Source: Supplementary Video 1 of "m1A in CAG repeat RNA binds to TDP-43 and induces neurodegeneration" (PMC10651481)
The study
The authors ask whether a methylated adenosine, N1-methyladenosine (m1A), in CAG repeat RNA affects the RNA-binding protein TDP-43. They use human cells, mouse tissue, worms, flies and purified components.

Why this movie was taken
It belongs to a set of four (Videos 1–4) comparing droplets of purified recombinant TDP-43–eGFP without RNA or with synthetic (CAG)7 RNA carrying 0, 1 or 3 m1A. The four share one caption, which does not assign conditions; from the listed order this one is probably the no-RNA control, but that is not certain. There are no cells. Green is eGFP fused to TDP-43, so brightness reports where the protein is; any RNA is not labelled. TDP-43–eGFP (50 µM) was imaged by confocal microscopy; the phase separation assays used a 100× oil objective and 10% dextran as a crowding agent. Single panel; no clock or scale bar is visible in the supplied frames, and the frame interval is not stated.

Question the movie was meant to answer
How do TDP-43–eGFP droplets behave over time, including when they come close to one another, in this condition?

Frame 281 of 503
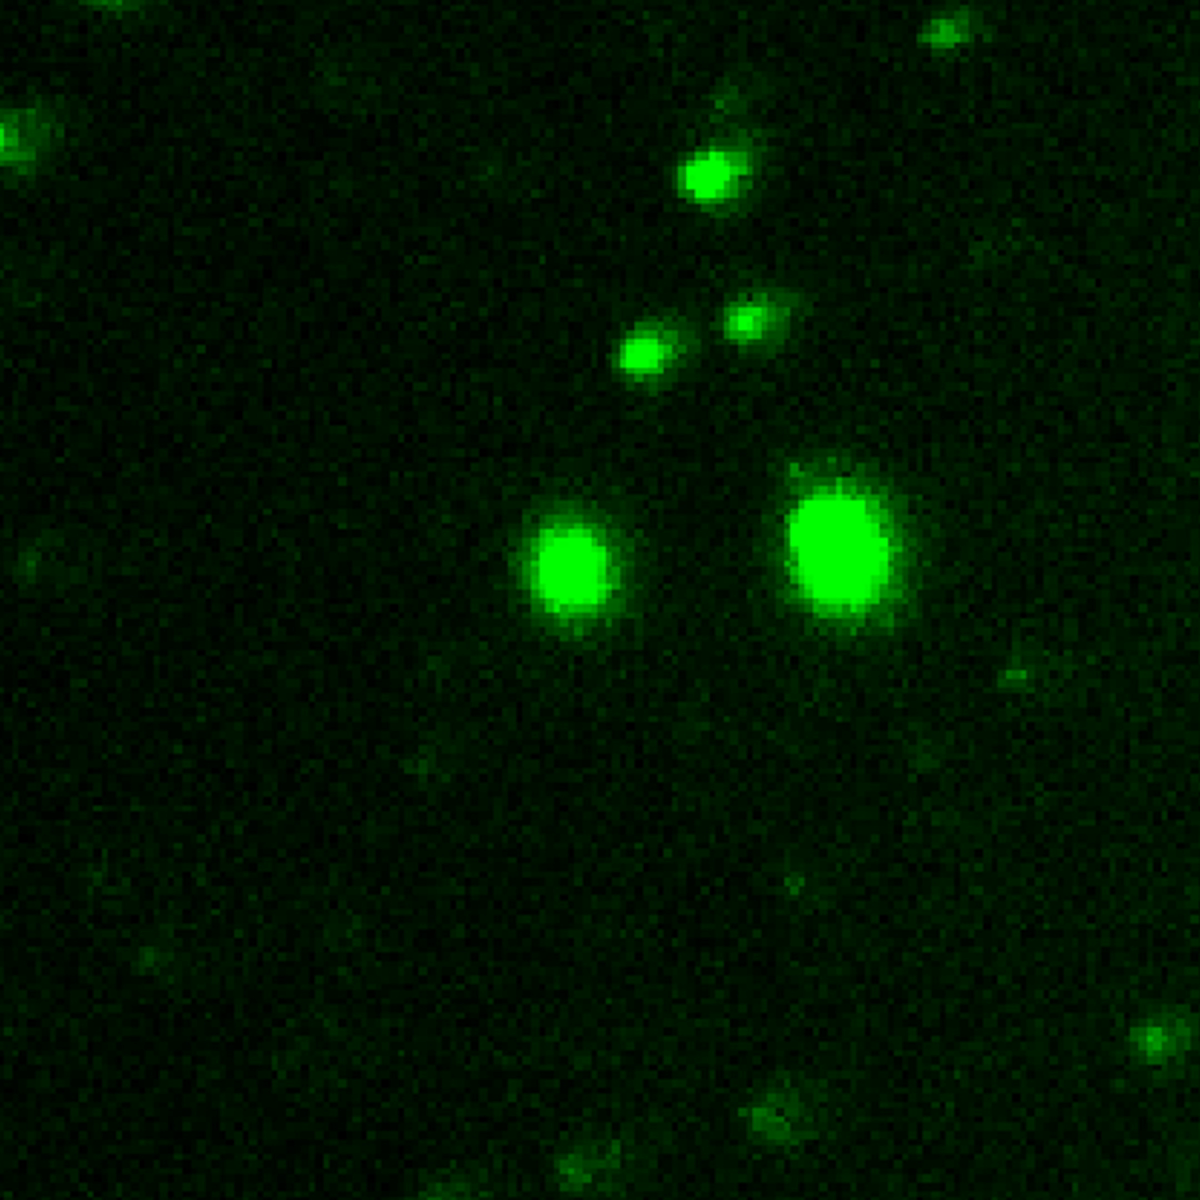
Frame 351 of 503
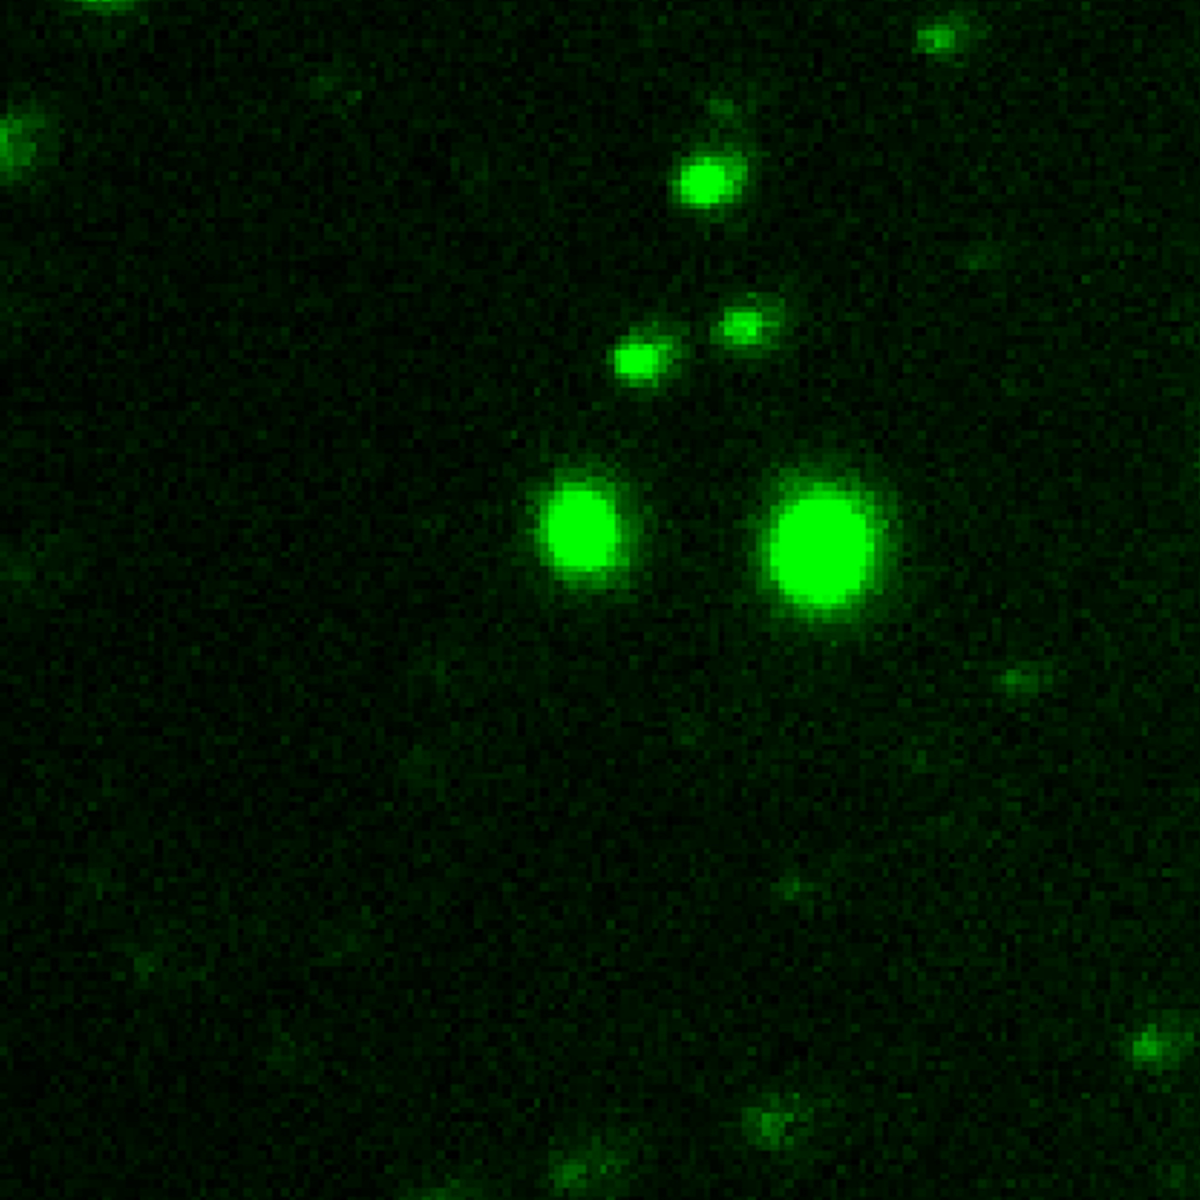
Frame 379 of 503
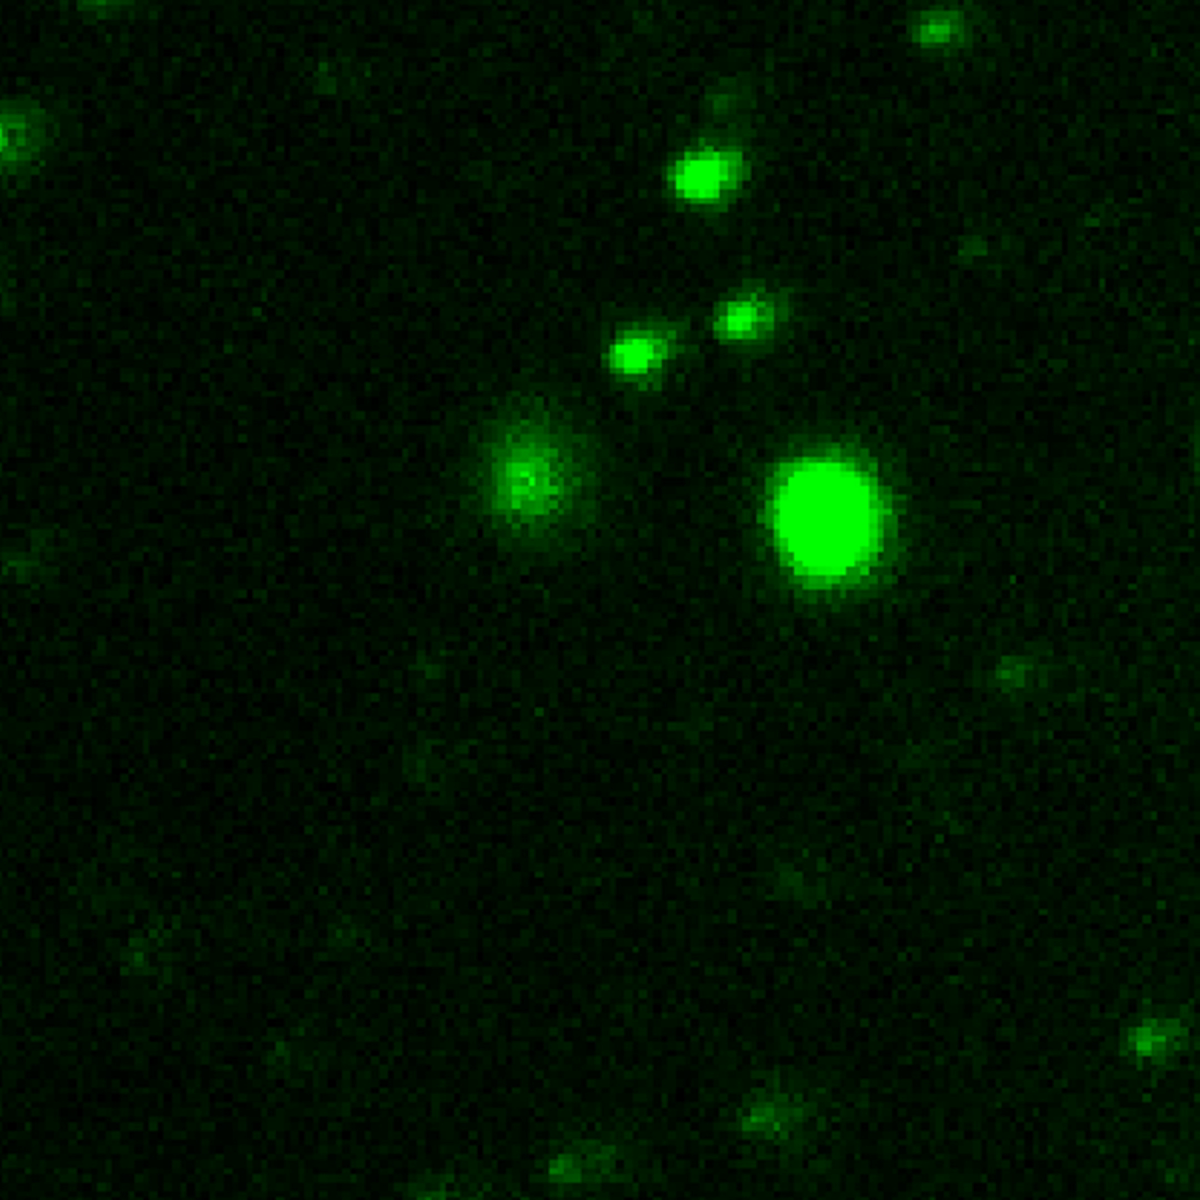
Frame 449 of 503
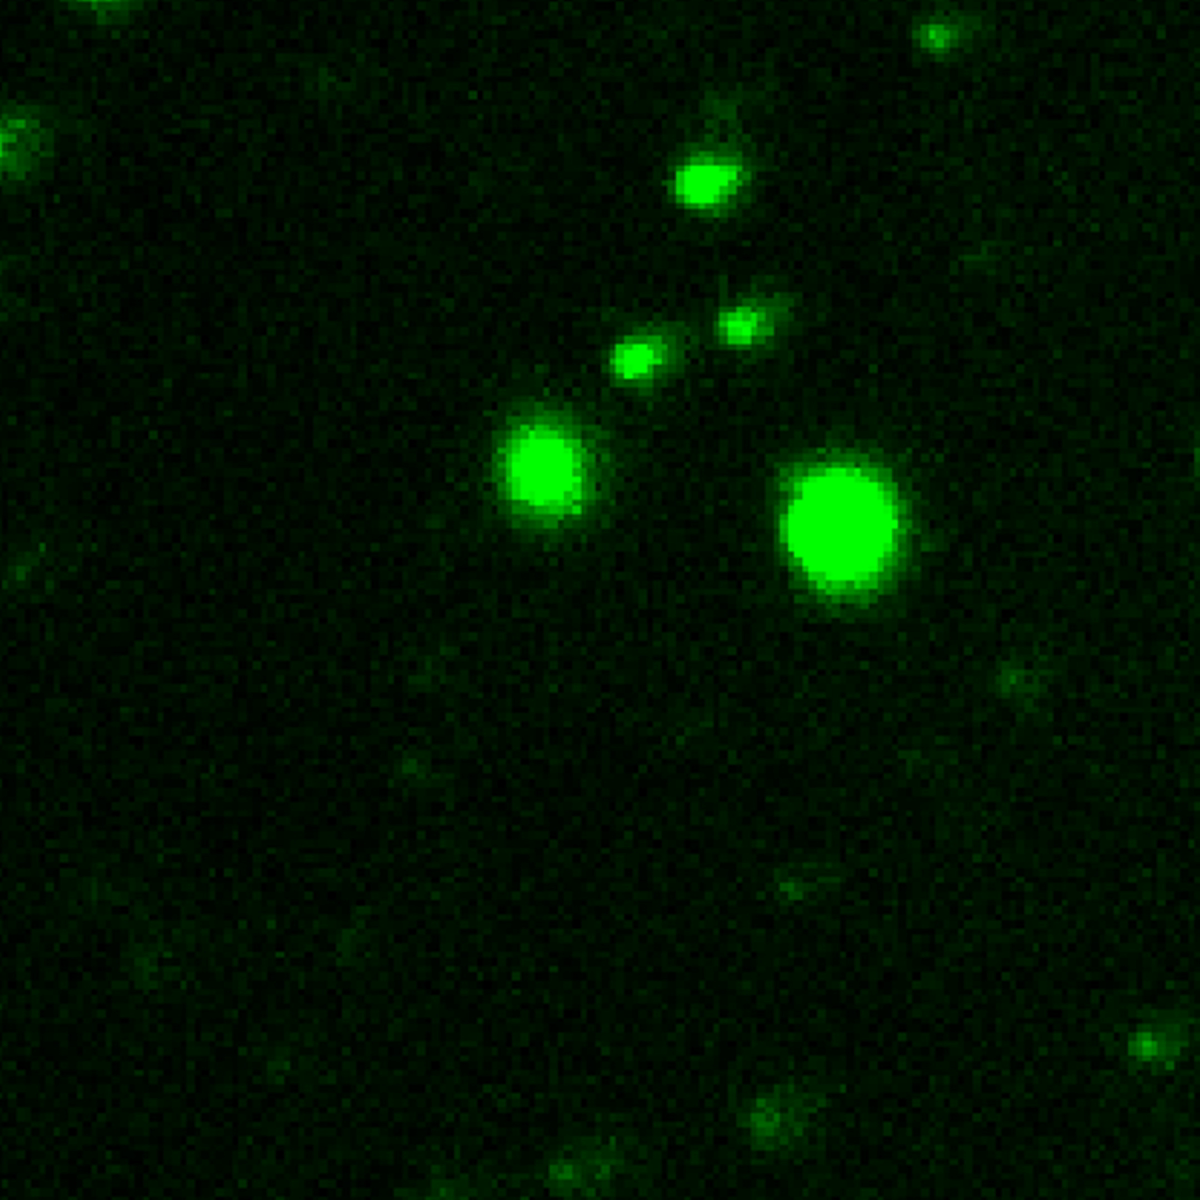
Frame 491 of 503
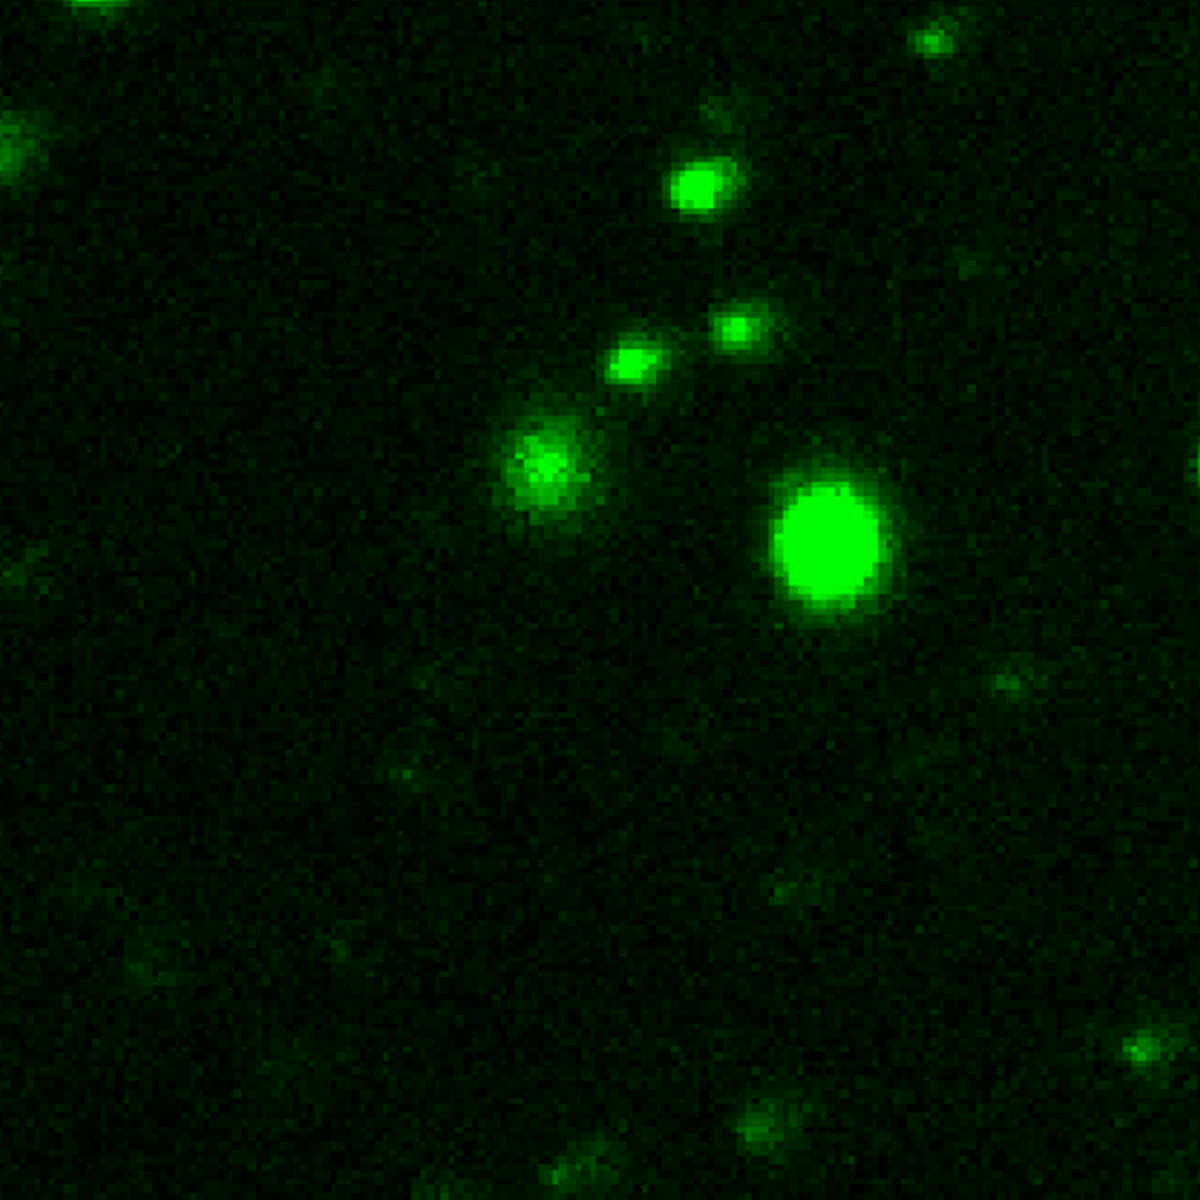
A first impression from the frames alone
The merged droplet re-centres over the old anchor site and never leaves it. Seen: measured by eye against the fixed droplets, the newly merged body is centred between its two parents. From about frame 281 to 379 its centre shifts toward the small parent's original site, then stays within a fraction of its own width of it to frame 491. The site appears to remain under the body throughout. A freely floating merged droplet should settle near the volume-weighted centre, close to the larger parent, and then wander. Inference: the small parent's attachment to the glass probably survived fusion and acts as a pinning point, with the liquid rounding up over it. This weakens Note 8's suggestion that the partner came free, and explains the merged droplet's reduced mobility and constant focus better than size does. Chance confinement remains possible because there is only one event.

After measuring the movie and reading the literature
Fused protein droplet stays over the stuck droplet's spot
In the single fusion event seen, a drifting TDP-43 droplet merged with a small motionless one and the combined droplet moved over the motionless droplet's spot and stayed there, which suggests loose sticking to the glass but does not exclude chance.

Two tests went against the pinning idea and the decisive ones (z-stack, flow, passivated glass) cannot be run here. What remains is one clearly measured event with an uncertain cause.

Protein droplets imaged on glass often stick. In this movie, the no-RNA TDP-43 control, several small droplets are motionless to about a pixel once stage drift is removed. One of them is the small partner in the only fusion. The large partner floats, going in and out of focus. The file has only 36 distinct images, so the post-fusion record is 18 points.

The observation holds in 1 of 1 events. The fused body is first centred 45 px from the stuck droplet's site, reaches 13.5 px by frame 308, and lies within 24 px, a third of its radius, in 14 of 14 later images. Its mass-conserving centre should have lain roughly 40-70 px towards the large parent. The shift is earlier than first reported, and the body ends about 20 px to one side.

At fusion, brightness fluctuation from focus changes falls from 18% to 3%; the free droplet in the same field barely changes, and later drifts 100 px while the fused body moves 3 px. A free-free fusion in Video 3 shows no such gain in focus stability. These favour adhesion, although large moving droplets in Videos 2 and 4 also stay in focus.

Reduced motion is weaker evidence than it looks. Squared steps fall 3.2-fold, but the Video 3 fusion, with no fixed droplet, shows a 2.1-2.2-fold fall, and the diffusion slope in this movie drops only 1.5-fold (P=0.30). After arrival, confinement is no tighter than a random walk would often give, and covering the site throughout is expected in over half of driftless walks. The body wanders ten times more than fixed droplets, so it is not rigidly held. What is unlikely is arriving and staying centred: 0.3-0.5% without drift, 1% with drift, by criteria chosen after the fact.

No other fusion onto a motionless droplet was seen in Videos 2-4. The paper's figure stops near the pear-shaped stage and its text mentions only fusion within 2.5 s. Adhesion of condensates to glass, and its distortion of sessile fusion, are already described.

Seen: re-centring, steady focus, a motionless parent. Inferred: glass contact (about 60%). Untested: survival of the small parent's own contact (about one in three). The practical message is a caution, limited to this event: one partner in the published control fusion was motionless, probably surface-bound.

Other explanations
1. Chance plus drift, about 30%. The large parent was already drifting up at -3.4 px per image; adding that drift raises the chance of late centring to 1% (max distance) or 2.7% (mean distance), before allowing for post-hoc choice of criteria. It does not explain the steady focus.
2. Wetting or friction on the coverslip, not the old anchor, about 25%. Fits the near-linear MSD and the 18-24 px offset in the last five images; not separable here.
3. Fusion or size alone, about 5-10%. Radius grows only about 4%, but Video 3 shows fusion without an anchor also reduces steps, and moving large droplets in Videos 2 and 4 keep steady focus (flux CV 0.055, 0.024, 0.025).
4. No fusion, one droplet over the other, under 5%. The neck at 252 rounds to one saturated disc by about 308-322 in the anchored droplets' focal plane.
5. Artefact: drift removed and frames de-duplicated. Saturation limits the 252-294 centroids and hides the interior, not the later round-body centroids.

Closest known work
Nearest: PMC10586374 (passages read): phase-separated droplets adhere to slides, and droplet pinning causes underestimates of surface tension from fusion of two sessile droplets. Same: pinning affects condensate fusion. Differs: other materials, two sessile drops, no tracked free-plus-stuck fusion.
PMC11145189 (passages read): condensates adhere to glass; on PF127 they move and rotate freely, and sparse biotin anchors arrest them while they barely wet (contact angle about 161 degrees). Differs: deliberate anchors, no inheritance through fusion.
PMC12262706 (passages read): surface tethers suppress Brownian motion of whole FUS condensates, which stay round. Differs likewise.
PMC8514506 (abstract only): fusion dynamics and shear relaxation, not adhesion.
Left as new: one tracked example of a free droplet re-centring over a stuck partner; the mechanism is not shown.

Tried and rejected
Confinement after arrival as proof of pinning: not different from a free walk. Covered site as evidence: 52-57% by chance without drift. Reduced steps as proof of anchoring: a free-free fusion in Video 3 shows a 2.1-2.2-fold fall, and Video 1's MSD slope falls non-significantly. Constant focus as proof on its own: seen in moving large droplets of Videos 2 and 4. Defocus as cause of the larger pre-fusion steps: in-focus steps are as large. Video 2 as step control: unusable, only 6 post-fusion images and strong shared jitter. Fusion centring in Videos 2 and 3: not measured, no fixed reference droplets. Two comparisons in a check did not run.

